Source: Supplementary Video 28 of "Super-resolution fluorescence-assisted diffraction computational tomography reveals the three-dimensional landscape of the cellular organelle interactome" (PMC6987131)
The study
The authors combine label-free optical diffraction tomography (ODT), which maps refractive index in 3D in living cells, with super-resolution fluorescence imaging, and use it to follow organelles and their contacts.

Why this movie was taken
It belongs to a set of four (Videos 28-31) of cultured human mesenchymal stem cells (hMSCs) of different ageing types. Which type is shown here is not stated in the available text. No fluorescent label is used. It is a single greyscale ODT panel: brightness is the refractive index difference (Δn, -0.013 black to 0.027 white), so brighter means optically denser. In COS-7 cells, the authors used fluorescent markers to match the brightest round spots to lipid droplets, larger, less bright vesicles to late endosomes/lysosomes, and worm-like segments to mitochondria; they call round vesicles darker than the cytosol dark-vacuole bodies. There are 50 frames, about 10 s apart; the printed clock runs from 00:00 to 08:10 (read as min:s). Scale bar 5 µm.

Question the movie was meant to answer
Which vesicles and organelles are visible in these stem cells, how abundant are the dark vesicles, where do they lie, and how do they behave over time?

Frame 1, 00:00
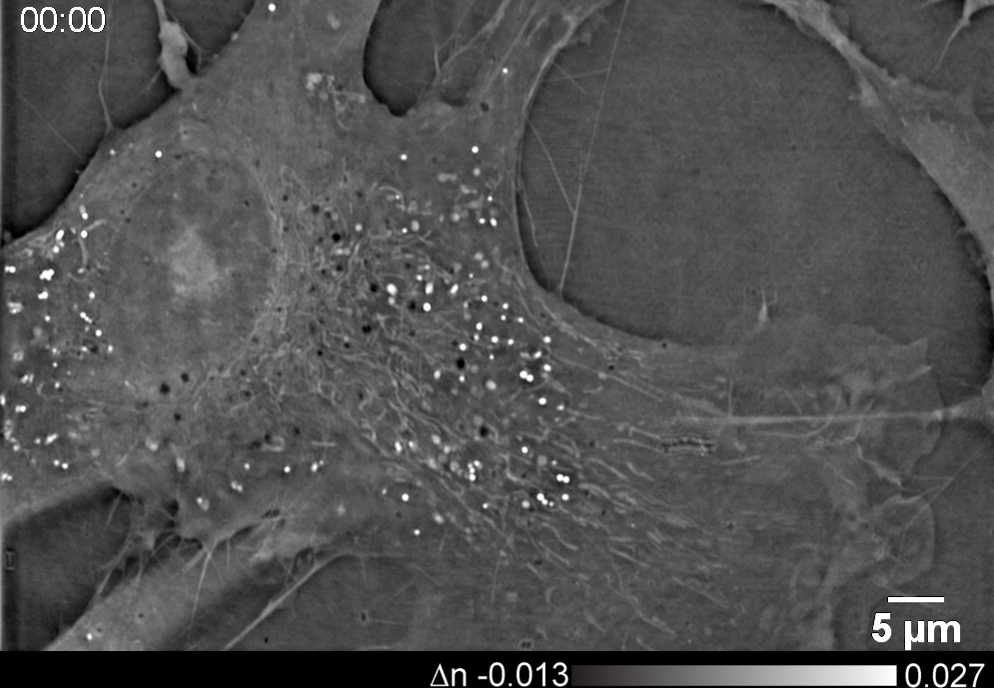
A mesenchymal stem cell lies spread and adherent, with its organelles grouped around an oval nucleus that holds a denser central region, probably nucleolar. Contrast here is refractive index, so each compartment shows by how concentrated its contents are. Worm-like mitochondria, which supply ATP and are normally carried and anchored along microtubules, mesh tightly on one side of the nucleus, then straighten and align toward the broad, thin lamella, where the cell is flat and nearly free of vesicles. The brightest round spots are probably lipid droplets, stores of neutral lipid, by analogy with the COS-7 matching; they lie in two groups flanking the nucleus, mixed with duller vesicles that may be late endosomes or lysosomes.

Dark-vacuole bodies, more dilute than the cytosol and so presumably fluid-filled, number a few dozen at most. They are mostly a micrometre or less across and cluster among the perinuclear mitochondria, with a few beneath the nucleus and almost none in the outer lamella. Thin fibres bridge the gap to a neighbouring cell, suggesting adhesion or retraction fibres.

The cell looks intact, without blebbing or swollen mitochondria. The movie will test whether the dark vacuoles move, fuse, grow or vanish over eight minutes; one frame cannot say, nor reveal the cell's ageing type.

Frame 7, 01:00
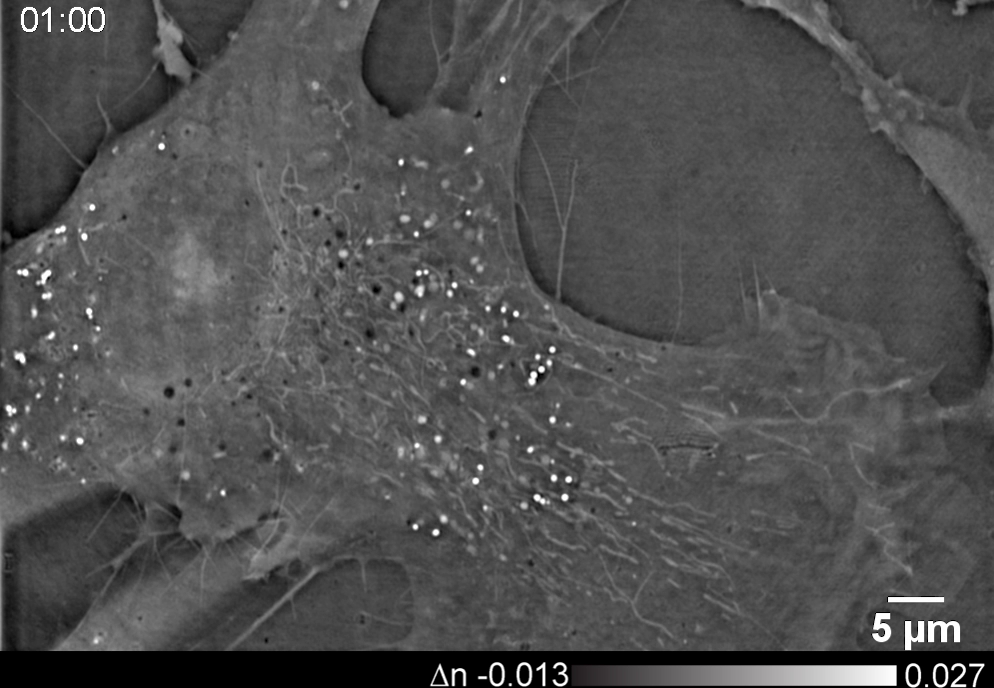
The cell moves its organelles while keeping their overall zoning, and its margin is active too. Lipid droplets and duller vesicles regroup over micrometres within a minute. Several droplets gather around a dark vacuole at the lamella side of the perinuclear zone, a possible contact, though one optical section cannot separate touching from passing close. Probably motors carry some of them along microtubules while others jostle in the cytoplasm. Mitochondria bend and shift but keep their alignment toward the lamella.

The dark vacuoles are steadier: the group beneath the nucleus keeps its arrangement from frame to frame, with only small drift, so they are lasting compartments rather than ten-second flickers. I see no clear fusion or growth.

The lamella's edge facing the cell-free gap pushes out two to three micrometres by 00:20, bearing thin spikes, but its outer corner has already drawn back several micrometres by 01:00. Lower down, a thin lobe advances three to four micrometres while folds behind it rearrange, suggesting actin-driven protrusion and ruffling that differs from place to place. The nuclear border fades, but a shift in imaged depth could explain that and some vanished droplets.

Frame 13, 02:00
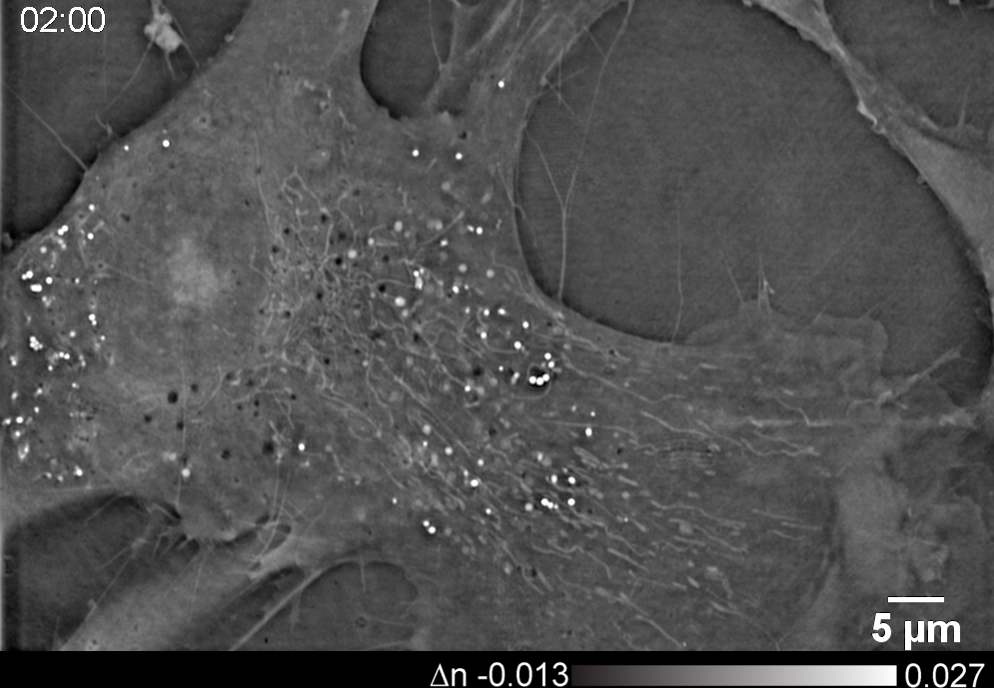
The cell keeps its dark vacuoles almost parked while smaller, denser organelles travel past them. The largest vacuole beneath the nucleus and its neighbours hold their pattern for another minute, without clear fusion or growth. Two nearer the lower margin look darker partway through, which filling or a small depth change could explain. Meanwhile, a few small dense vesicles or droplets appear to move from this region to the cell margin, about 4 µm in half a minute, and are gone from view by 02:00. Directed motor transport is likely, but secretion cannot be claimed; they may simply have left the section.

Droplets still hug the dark space on the lamella side, some lined up along its rim by 02:00, but they change places every ten seconds. A changing contact, simple crowding or the droplets' own optical halo would look alike here. A solitary vacuole about 6 µm closer to the nucleus, just as dark and about a micrometre wide, stays put without such a ring. Droplets on the nucleus's far side bunch and loosen repeatedly.

The advancing lamella flattens into a smoother sheet while its outer corner draws back and a broad dense fold lies farther inward, consistent with actin-driven ruffles folding rearward.

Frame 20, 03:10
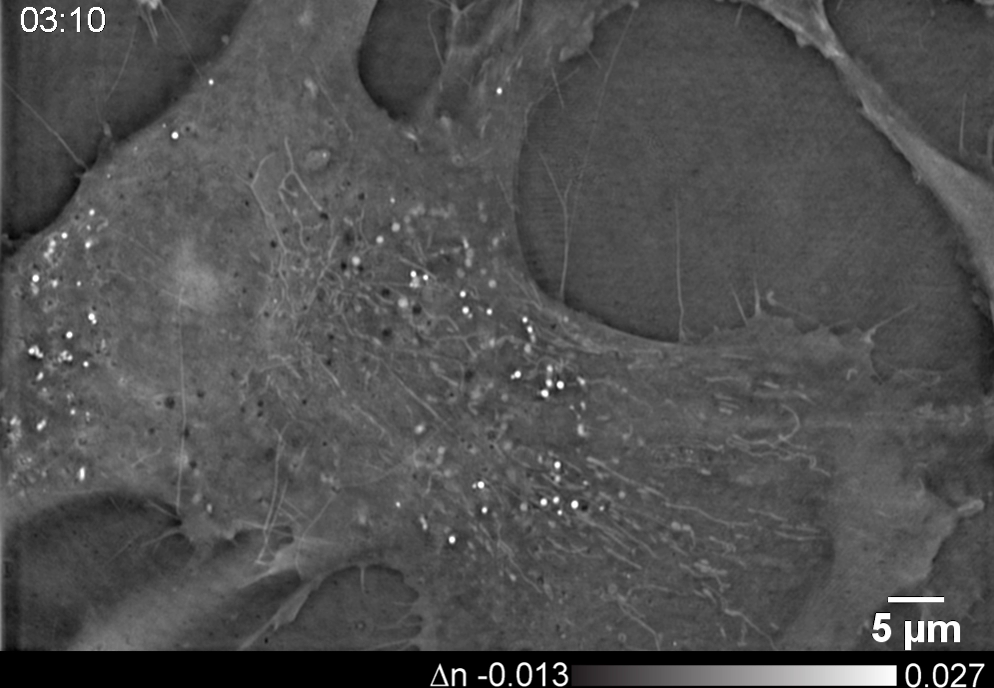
The cell loosens one droplet cluster this minute while its leading margin remodels again. The droplets packed around the lamella-side dark space spread apart within the same neighbourhood, and that space thins until no clear vacuole remains. The solitary vacuole nearer the nucleus dims over the same frames, almost without moving. One shift in imaged depth could therefore explain both losses of contrast, while the droplets' spreading shows that they are not bound in a fixed ring.

The dark vacuoles beneath the nucleus also lose contrast, and several drop from view, but the largest stays almost in place, drifting only about half a micrometre. Droplets fade nearby while fine fibres and long mitochondria beside the nucleus sharpen, so a shift in imaged depth explains this better than emptying or fusion.

In the lamella, one mitochondrion bends into a hook that persists for about half a minute, probably through motor pulling or buckling. The upper edge draws back slightly, exposing spikes, while the broad fold's outer margin reaches a few micrometres outward, suggesting locally unsynchronised actin protrusion and retraction.

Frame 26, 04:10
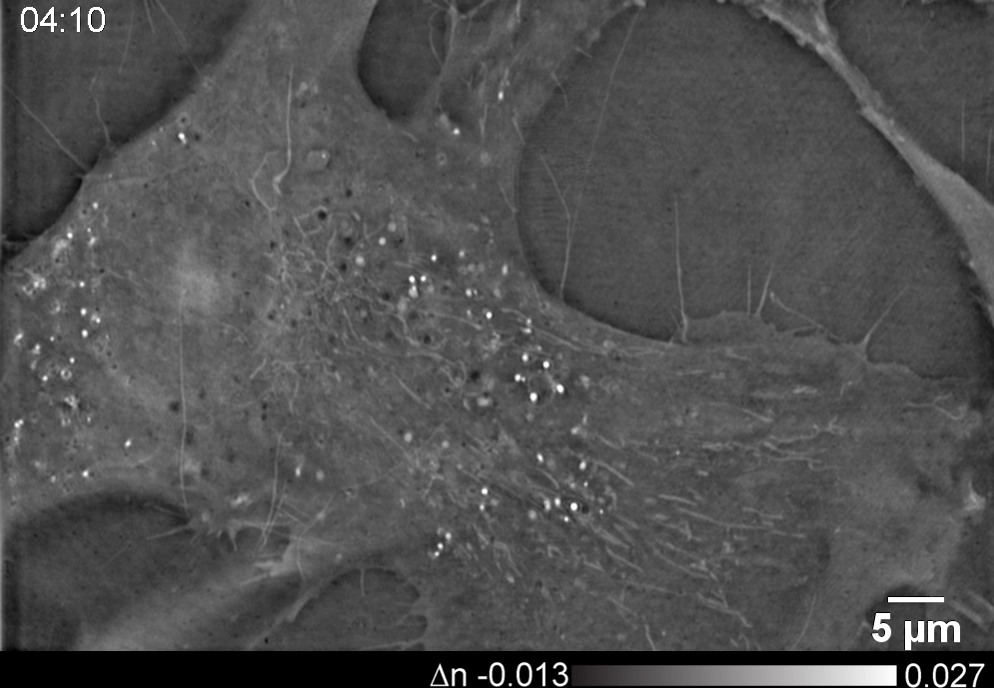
The cell draws a branched mitochondrion out of the perinuclear mesh while its larger dark vacuoles stay parked. Above the nucleus, one limb of a looped thread shows a gap from the mesh by 03:20. The loop then unfolds into a nearly straight strand whose tip advances about 6.5 µm into the upper process between 03:10 and 04:10, while its trailing end swells into a bulb by 04:00. That pace, about 0.1 µm/s, fits motor pulling along a microtubule. In other cells, pulling draws thin tubules from a bulkier mitochondrial body, which may then divide (PMC10998583); here the gap could still be a limb leaving the section. In the lamella, the hooked mitochondrion is lost from view early and the others lie parallel again, so that bend was transient.

The largest vacuole beneath the nucleus and a small pair nearby keep their places without clear fusion. The solitary vacuole on the nuclear side of the lamella-side droplets is distinct again, within half a micrometre of its 02:00 position, so it was probably out of focus rather than lost. Across the nucleus, droplets briefly line up, then scatter; a dense vesicle near the lower margin instead stays almost fixed for 40 s, perhaps tethered.

The lamella's upper edge pushes out again by about 2 µm and smooths, consistent with renewed actin protrusion.

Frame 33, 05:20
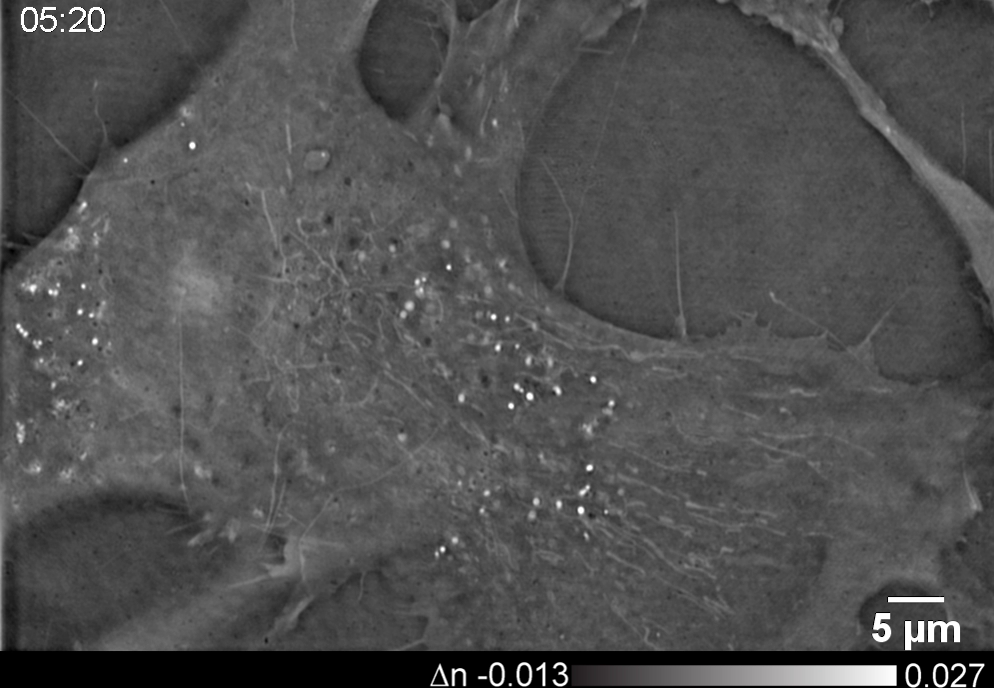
The cell's long mitochondrion appears to divide as it is pulled into the upper process. By 04:30 a bead sits free behind the swollen tail, and by 05:10 the tail has moved on until almost 3 µm separates them, while the bead stays in view. Between 05:10 and 05:20 the strand itself turns into two short rods and a more distant thread. Fission under tension is likely for the bead, since both parts stay in the section. For the upper gaps, part of the strand leaving the section remains possible.

The cell also pulls back part of its leading margin. The low sheet along the upper edge of the lamella retracts by about 2 to 3 µm from roughly 04:40, leaving short spikes, and a rounded cell-free gap widens near the outer corner. Protrusion there is short-lived, probably because actin assembly or adhesion fails locally.

The dense vesicle near the lower margin holds its place until 05:00, then is gone within 10 s. Sudden release from a tether, exit from the section or secretion would look the same. Some lamella-side droplets spread a few micrometres outward, while others stay bunched.

The largest vacuole beneath the nucleus darkens around 04:40, then fades in place. Its neighbours weaken too, so a depth change is likelier than emptying, and I see no fusion.

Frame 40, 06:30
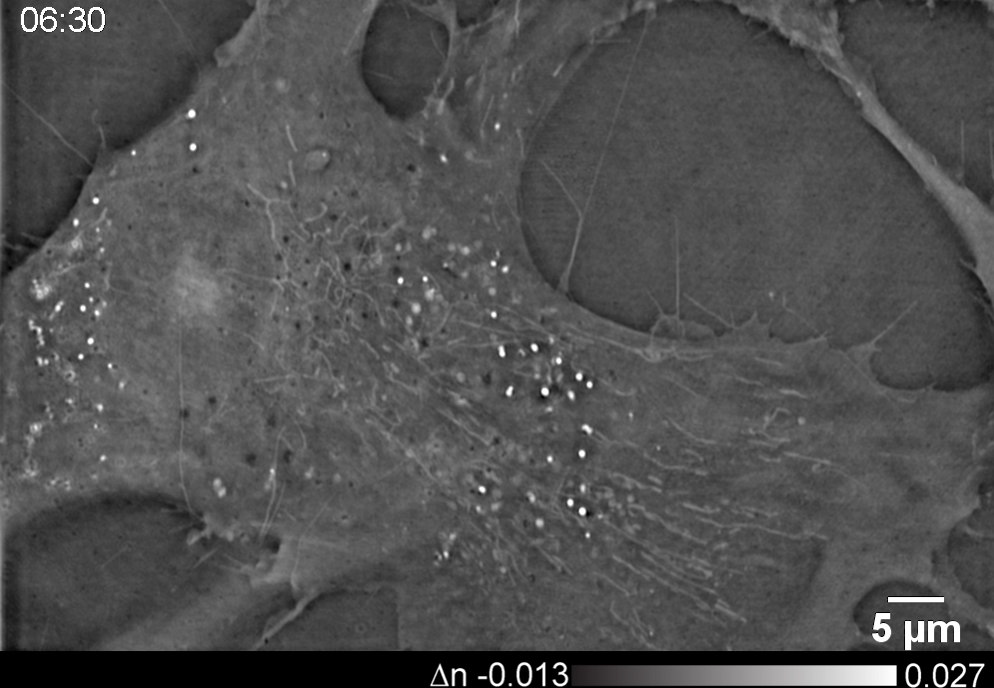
The cell's dark vacuoles stay in place even when hard to see: the group beneath the nucleus is faint through about 06:20 and starts to regain contrast at 06:30, in much its earlier arrangement. That supports the depth-change reading of their fading over emptying, and I see no clear fusion. A few more also stand out in the perinuclear mitochondrial mesh, but as focus there improves slightly, this need not mean new vacuoles.

On the lamella side, the solitary vacuole, about a micrometre wide and seen near this spot since the start, stays nearly fixed while droplets change places around it. Its droplet neighbours come and go, which argues against a stable shared tether. Above the nucleus, the two mitochondrial rods and the bead stay apart, so that separation outlasts a momentary loss of focus.

Nearer the lower mitochondrial array, one droplet holds its place for all 70 s, probably anchored or hemmed in, and a second sits beside it from about 06:00 without visibly merging.

A dense flap spreads several micrometres along the cell's upper margin from about 05:40, though whether this cell or a neighbour makes it is unclear. The lamella's upper edge pushes out a small ruffle between spikes, suggesting renewed local actin assembly.

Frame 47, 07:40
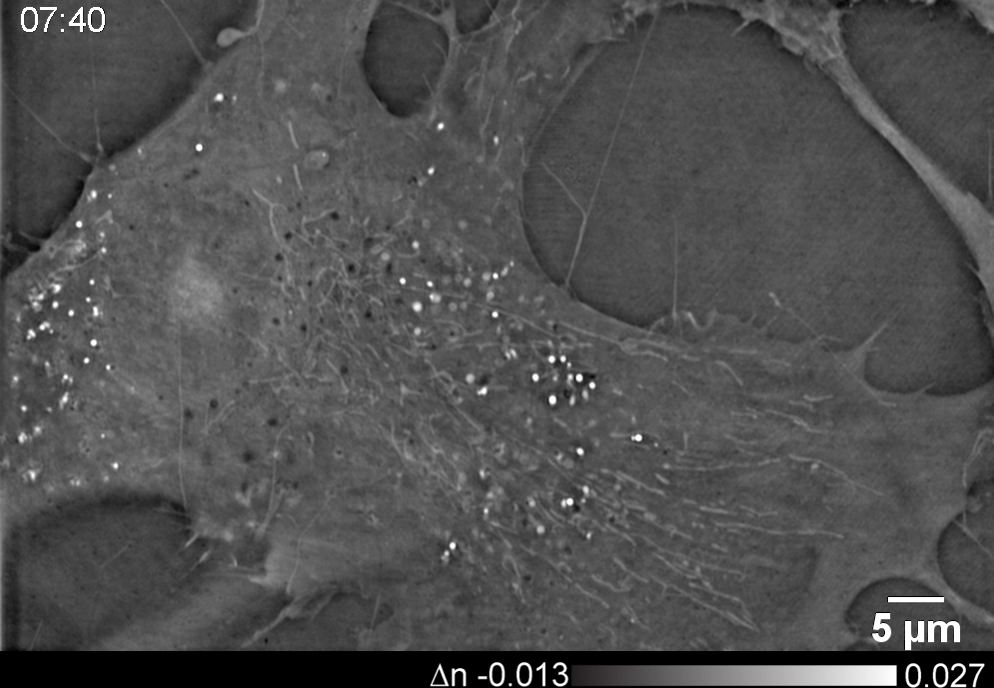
The cell moves individual droplets in runs and pauses, while its vacuoles stay parked. One droplet below the lamella-side cluster travels 4 to 5 µm toward the lamella in two steps between 06:30 and 06:50, then stays within a micrometre until 07:40. Above the nucleus, the upper of two paired droplets hardly moves until 07:20, then jumps 2 to 3 µm within 10 s. Such starts and stops suggest intermittent motor pulling along microtubules, rather than diffusion alone. The remaining cluster draws into a tighter ring; its dark centre may partly be halo.

At the nuclear side of this cluster, a duller vesicle, possibly lysosomal, closes on the solitary dark vacuole from about 2 µm to just over 1 µm, centre to centre, by 07:00 and stays at its flank. It is a better contact candidate than the changing droplets, though no merging is visible. The vacuoles beneath the nucleus darken together around 07:00, then fade again by 07:20 in the same pattern, so focus is still shifting.

The flap at the upper margin gathers by about 07:00 into a rounded knob some 2 µm wide on a thin stalk, so a collapsing protrusion fits better than a bleb. The lamella's upper-edge ruffle reshapes, presumably through continuing actin remodelling.

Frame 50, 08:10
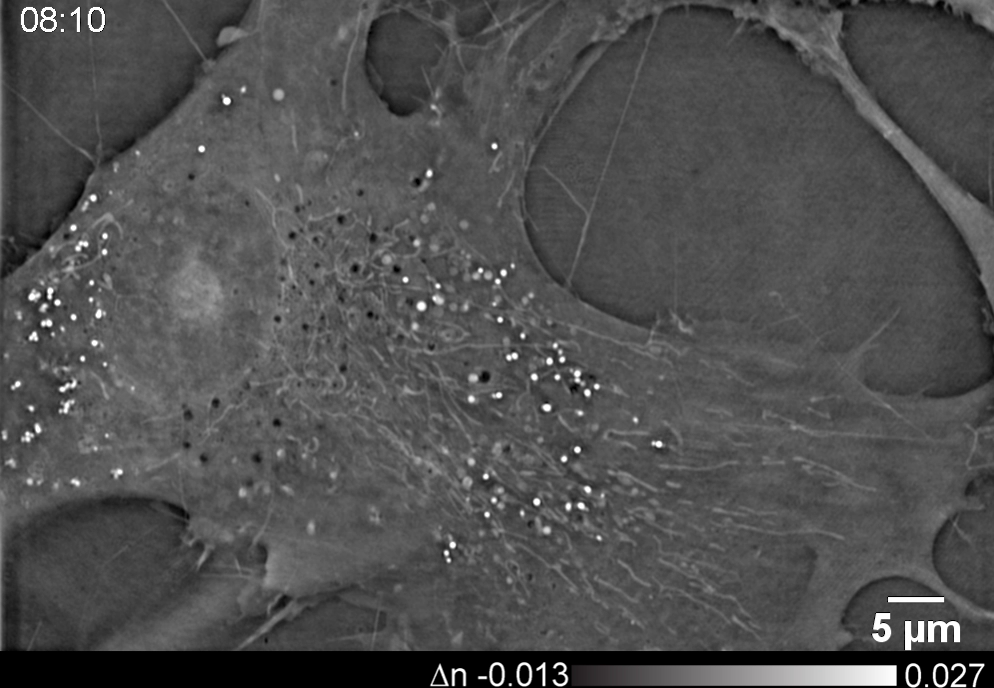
The cell ends the movie with its dark vacuoles in their usual places, numbering a few dozen. Between 07:50 and 08:00 they darken together in the perinuclear mesh and beneath the nucleus, as the nuclear border and many mitochondria sharpen. A focus shift explains this better than a burst of vacuole formation. Their repeated return, with no clear fusion, suggests durable compartments anchored or confined near the nucleus.

The vacuole on the nuclear side of the droplet cluster, faint at 07:40, is distinct again beside the same duller vesicle, which has barely moved. That strengthens the case for a lasting contact, perhaps with a lysosome, though no exchange is visible.

The droplet ring loosens again, yet a round dark body persists in its midst while the droplets rearrange, so a small vacuole probably lies there as well as any halo. The droplet that had paused near the lamella moves about 2 µm farther out at 08:00, then stops, consistent with intermittent motor transport. The lamella's upper-edge ruffle fades, by flattening or leaving the section. Nothing here reveals the cell's ageing type.

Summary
This adherent stem cell holds its dark vacuoles near the nucleus while moving denser organelles around them and remodelling its margin. Mitochondria mesh beside the nucleus and line up toward the lamella, probably along microtubules. Presumed lipid droplets keep to two zones flanking the nucleus but regroup within a minute. Some move in runs and pauses, as at 06:30-06:50, 07:20-07:30 and 08:00, consistent with intermittent motor transport. One branched mitochondrion is drawn about 6.5 µm into the upper process from 03:10 to 04:10, leaves a bead behind by 04:30 and appears in separate pieces by 05:20. Vacuoles fade from about 02:20, are faintest around 05:10-06:20, darken briefly near 07:00 and return at 08:00-08:10, best explained by changes in imaged depth. I see no clear fusion. Actin probably drives the lamella's protrusion by 00:20, its smoothing by 02:00, renewed protrusion by 04:10 and upper-edge retraction after 04:40. A flap on the upper margin gathers into a stalked knob by 07:00. By 08:10, rounded cell-free gaps indent the lamella's outer corner. With organelle zoning kept throughout, the cell shows no obvious collapse.

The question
Partly. The cell shows mitochondria, probable lipid droplets, duller vesicles that may be late endosomes or lysosomes, and dark vacuoles. The vacuoles number a few dozen, mostly a micrometre or less across. They concentrate in the perinuclear mitochondrial mesh and in the cytoplasm just below the nucleus in the image, and are nearly absent from the outer lamella (00:00, 02:00, 08:10). They last for minutes: one solitary vacuole can be followed near one spot for the whole movie, and the largest drifts about 3 µm in eight minutes, without clear fusion or growth. Exact counts, formation and loss remain unresolved, because visibility changes with focus; at mid-movie only about a third as many stand out as at the start. Counted the same way, the cells in Videos 29-31 show roughly 90 to 190 at any time, so this one has the fewest. Those are single cells in different fields and focal planes, and the types are not stated here, so this cannot be linked to ageing. Vesicle identities rest on the COS-7 matching.

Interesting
First, the dense nuclear region moves steadily about 2.2 µm and the largest vacuole beneath the nucleus about 3.1 µm between 00:00 and 08:10, in directions about 30 degrees apart. The upper-left cell margin moves inward 1.2 to 1.4 µm, while the lower-left margin hardly moves. The cell body may be shifting with its rear retracting, carrying nucleus and vacuoles on a shared perinuclear cytoskeleton. Confidence is moderate for the shift and low for the cause; track them in full 3D stacks, then disrupt microtubules, vimentin or actin separately.

Second, a duller vesicle closes on the solitary lamella-side vacuole by 07:00 and stays at its flank to 08:10 while droplets come and go. This could be a lasting contact, perhaps with a lysosome. Confidence is moderate for proximity and low for contact; label with LAMP1 and an endocytosed dextran, then use correlative electron microscopy.

Third, the mitochondrion pulled into the upper process leaves a bead from its swollen tail at 04:30, and its remaining rods stay apart until 08:10. In other cells, tension can drive such fission after a tubule is drawn out (PMC10998583). Confidence is moderate for separation of the bead and low for the upper gaps, where depth may mislead; image matrix and outer-membrane markers with DRP1 in 3D.

